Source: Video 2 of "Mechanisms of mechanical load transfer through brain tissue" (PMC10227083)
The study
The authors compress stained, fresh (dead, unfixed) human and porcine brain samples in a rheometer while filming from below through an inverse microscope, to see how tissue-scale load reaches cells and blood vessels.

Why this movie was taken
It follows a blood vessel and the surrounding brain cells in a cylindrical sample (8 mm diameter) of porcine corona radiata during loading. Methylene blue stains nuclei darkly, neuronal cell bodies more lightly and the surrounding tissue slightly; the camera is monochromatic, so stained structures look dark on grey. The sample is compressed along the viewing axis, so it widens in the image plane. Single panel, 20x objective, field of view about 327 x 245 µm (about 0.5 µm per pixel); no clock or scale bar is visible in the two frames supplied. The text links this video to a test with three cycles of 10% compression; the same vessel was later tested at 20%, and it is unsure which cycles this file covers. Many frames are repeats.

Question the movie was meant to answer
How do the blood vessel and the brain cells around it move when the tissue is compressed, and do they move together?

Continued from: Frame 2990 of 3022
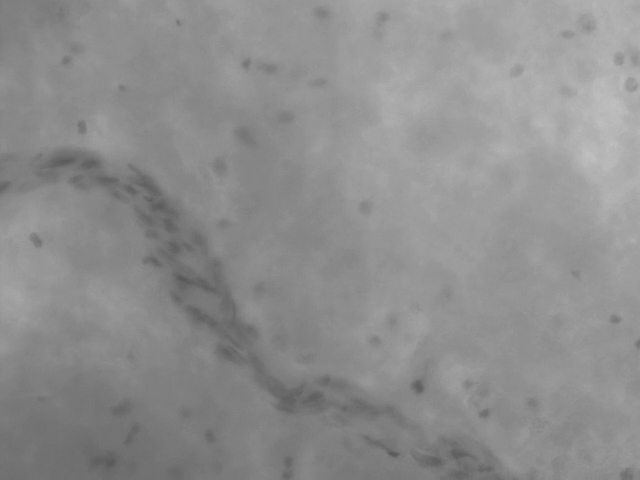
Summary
This dead tissue responds passively: imposed load moves the matrix and cells, which push and carry the vessel. In frames 1–37 upstream parenchyma advances 6–11 µm while the vessel wall and far flank move only 1–4 µm; the vessel then gives way and travels with the tissue. By the end of the first stroke the cells have gone 320–355 µm, slowed to creep, then reversed (frame 477). Later 10% strokes repeat at about 195–230 µm, with nuclear spacing shortening outward and stretching on return, and with less path offset than in the first cycle. From about frame 1894 the third return abruptly speeds up and changes course, reaching about 375 µm and bringing cells within 15–20 µm of their start. Spacing hardly changes with that extra distance, so the first offset was mainly sliding or other whole-field translation, not stored strain.

After a transition, a larger stroke (frames 2136–2591) reaches 420–500 µm with about twice the shortening, probably the 20% test. The return through frame 2990 ends in creep. Recovery stays incomplete: the vessel's oblique stretch, gently sloping at frame 1, is much steeper. Ideal widening would stretch spacing outward, so friction, local bulging or an unseen load phase must matter. Repeated frames make speeds and rests unreliable.

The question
The movie partly answers it. The vessel and nearby cells move together for most of each stroke: in frames 49–106 and 1905–1965, wall nuclei and neighbours on both flanks mostly agree within about 1–3 µm, with no visible gap. They do not at the start of a stroke. In frames 1–43, and more mildly in the strokes before frames 841, 1555 and 2136, the wall moves with its downstream flank, or slightly less, while upstream tissue moves several micrometres more and presses against it. Distant cells move farther, and the vessel turns and bends (frames 2136–2171). On the last return the upper bend lags the tissue just ahead by 20–25 µm, so attachment is uncertain there, and it is untested when the vessel is out of view. Depth motion, unknown load timing and possible sliding prevent a full answer.

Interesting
First, the vessel yields late: tissue is squeezed against it before it moves, most abruptly in the first stroke. Plate friction may hold the vessel and far flank until a grip breaks, or the wall or its branches may anchor it. I am confident of the delay, not its cause. Lubricated and bonded plates, with force recorded alongside tracking, could separate these.

Second, the vessel turns and bends while changing length little, and stays bent at frame 2990. Its wall may resist axial shortening, so the tissue bends it; residual load or lasting deformation could hold the bend. Many wall nuclei then lie oblique to the turned axis, whereas most followed it at frame 1, perhaps because the wall shears internally. I am fairly sure of the bending, less of the rest. Three-dimensional imaging with endothelial and smooth-muscle labels, long recovery and tests on isolated vessels would help.

Third, at the upper bend on the last return, a nucleus about 12 µm from a wall nucleus ends nearly 40 µm away with no open gap. The parenchyma may stretch strongly, slide along the wall, or shear between depths. Confidence is low to moderate; confocal tracking with a basement-membrane label could decide.

